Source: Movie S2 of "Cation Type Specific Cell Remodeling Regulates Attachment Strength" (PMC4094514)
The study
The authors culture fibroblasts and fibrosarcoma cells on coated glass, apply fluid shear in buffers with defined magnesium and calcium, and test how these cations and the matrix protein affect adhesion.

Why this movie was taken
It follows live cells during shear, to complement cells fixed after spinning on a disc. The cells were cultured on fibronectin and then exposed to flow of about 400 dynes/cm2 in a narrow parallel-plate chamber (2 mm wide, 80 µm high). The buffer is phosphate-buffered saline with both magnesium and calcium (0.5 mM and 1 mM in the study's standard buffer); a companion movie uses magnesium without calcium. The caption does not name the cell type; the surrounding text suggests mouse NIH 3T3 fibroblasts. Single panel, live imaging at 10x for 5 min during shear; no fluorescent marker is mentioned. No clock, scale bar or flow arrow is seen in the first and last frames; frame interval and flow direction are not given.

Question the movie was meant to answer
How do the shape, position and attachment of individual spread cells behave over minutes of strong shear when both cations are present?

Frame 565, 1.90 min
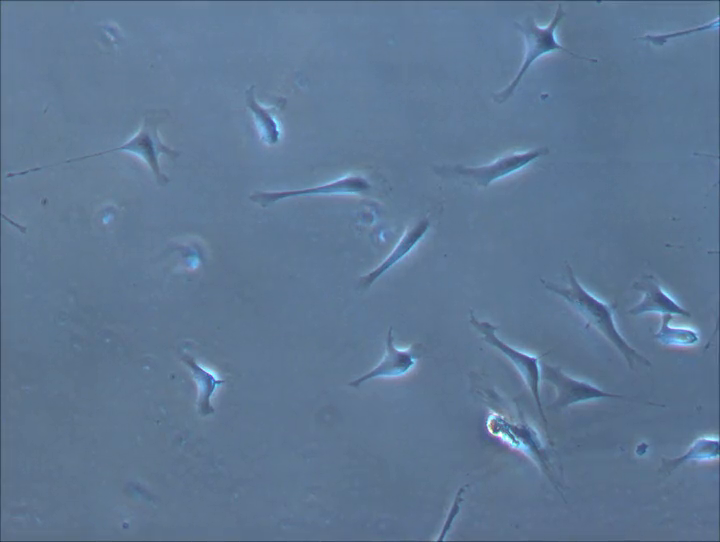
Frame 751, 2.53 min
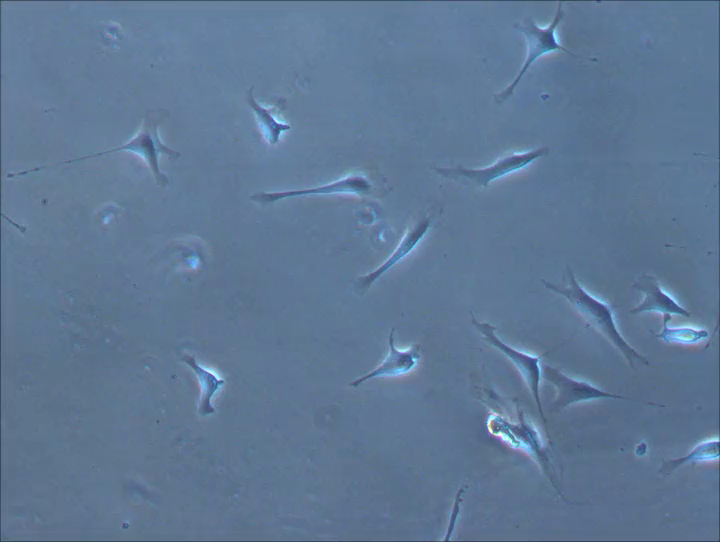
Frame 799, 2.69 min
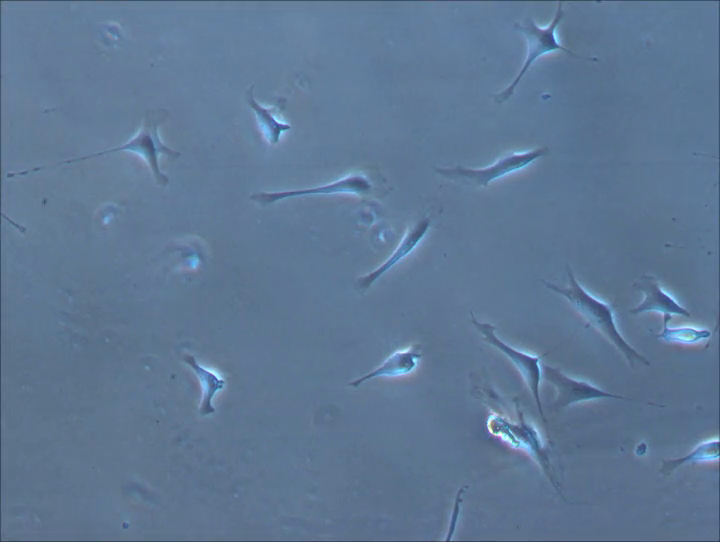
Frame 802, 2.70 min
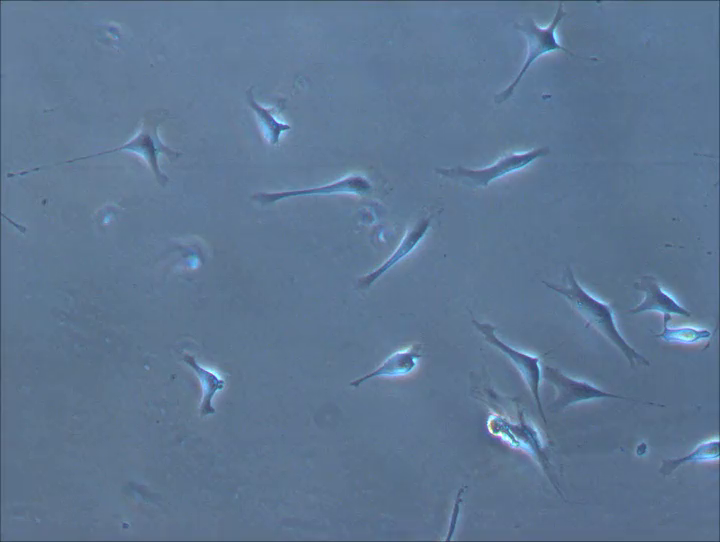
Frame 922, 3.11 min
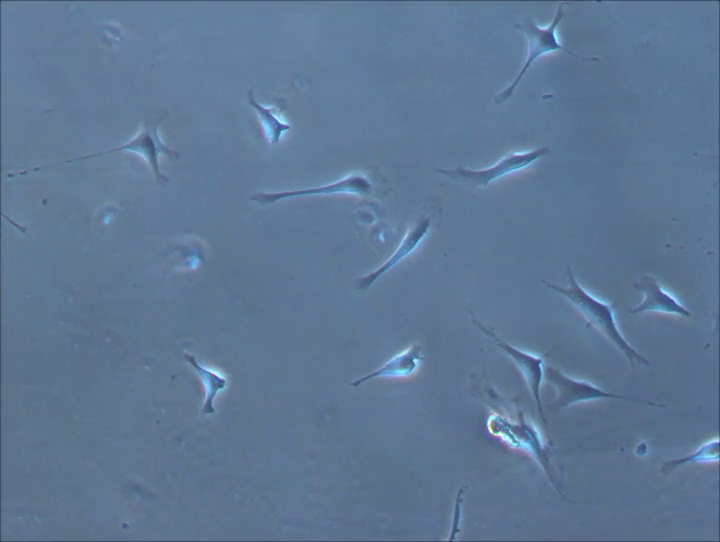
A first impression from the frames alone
A tail under flow thins into stationary dots while its cell stays attached. Seen: three swellings are present from the start. The thread between them thins from about 1.7 min and is almost undetectable by about 2.9 min, leaving separate dots that do not move, while the tail nearer the body stays continuous. Established: tensed or actin-poor membrane tubes can pearl, and retraction fibres stay bound at integrin-rich sites. Inference: the swellings may be discrete adhesion sites while cytoplasm drains from the segments between them. If so, the far tail may stop bearing load without any visible detachment. Membrane nanotubes below phase resolution could still link the dots.

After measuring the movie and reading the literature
One cell tail turns into beads under flow
In one of seven thin cell tails measured during strong flow, a lumpy thread changed over about three minutes into separate compact beads while its cell stayed attached, which looks like the known beading of thin membrane tubes, although its cause was not tested.

The tests that would decide the mechanism could not be run: no membrane, actin or adhesion label, no flow-free movie, no cut tail. The search for a repeat came out against a general effect. Of seven thin tails that could be measured, one lost its links this way: one of two in Movie S2, none of five in Movie S1, whose buffer lacks calcium.

That one event is real. A long-tailed cell at the left of Movie S2 stays attached throughout. Its far tail begins as a lumpy thread with three swellings about 13 pixels apart. From about 1.7 minutes the links fade, pass half strength near 2.1-2.2 minutes and end close to background, while the swellings keep their darkness and shrink into compact dots. A debris speck and the neighbouring tail stay constant, so focus, exposure and compression are poor explanations. Compression does damage the first half minute.

The first description needs three corrections. The dots shift sideways by 0.6-1.4 pixels, with a larger shift of the tail nearer the body, while debris stays put. The nearer tail also sharpens into two modest beads. The faint link between the dots and the nearer tail was weak from the start and never fully goes. The far end is beyond view.

The simplest reading is pearling: a thin membrane tube resolves into beads joined by much thinner tube. Tension jumps do this in pulled tubes, and swelling does it on fibroblast retraction fibres. Whether flow, buffer, actin loss or the cell's own pull drove it here is untested, and the six other tails weaken flow as a sufficient cause.

The adhesion-site idea stays open. Holding position along the tail under this flow suggests some attachment (inference), and integrin gathers at swellings on retraction fibres. The sideways drift argues against rigid anchoring at every bead. Drainage into the beads is not supported: darkness lost from the links does not appear in the beads, though phase darkness is not mass. Loss of load was not tested.

In the paper, Fig S2D shows tails with swellings just after shear without comment; Figs 3 and S3 show paxillin left by peeled edges; Figs 2, 4, 8 and S1 do not show the event. No passage read mentions beading.

This is a likely new instance of a known membrane behaviour, seen in a single tail.

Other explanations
1. Swellings are discrete adhesion sites (first reader): about 30% that beads coincide with attachments (compatible with pearling); about 10% that the far tail stops bearing load. For: along-tail positions hold within 0.5 px, where by inference a free bead would be swept away. Against: beads and near-body tail drift sideways smoothly while debris does not. Missing tests: paxillin label, laser cut.
2. Links break, leaving isolated remnants: about 20%. For: links end near background. Against: gradual fading, no recoil seen, faint b3-b4 link persists.
3. Migrasome-like swellings on a retraction fibre: about 10%, overlaps with pearling. Against: beads do not grow; no marker.
4. Focus or compression: under 5%. Against: flat controls in the same frames.
5. Debris beside the tail: under 3%. The dots lie in the thread and drift with it.

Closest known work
Nearest: PMC11900186 (opened passages): hypotonic medium makes bulges on live L929 retraction fibres within tens of seconds, mostly at junctions, gone in 3-5 min. Same: beads on thin cell tails, attributed to membrane tension. Differs: osmotic trigger, no shear.
PMC9950420 (opened passages): tension jump pearls tubes pulled from vesicles; swellings can move along the tube.
PMC7018976 (opened passages): theory of beaded nanotubes.
PMC10397319 (opened passages): integrin alpha5 at migrasome formation sites; no flow.
PMC10032539 (opened passages): trypanosomes held under flow by nanotubules with anchoring pads.
Left as new: only a time course of one fibroblast tail losing its links under strong flow. Nine searches of open papers found no match; classic pearling papers (Bar-Ziv and Moses) were seen only as references.

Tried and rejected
Repeat in other tails: not found, 1 of 7. Focus or exposure loss: rejected by controls. Fully fixed dots: rejected by sideways drift. Drainage into the beads: not supported. Tip-to-body wave: not established from two bead groups. High-pass unevenness in S1 tails: no clean upward trend; y161 values before about 2.3 min come from another cell and were dropped. Misplaced measurements not used: one S1 strip off the image, one S1 panel that missed its tail, two S2 boxes.

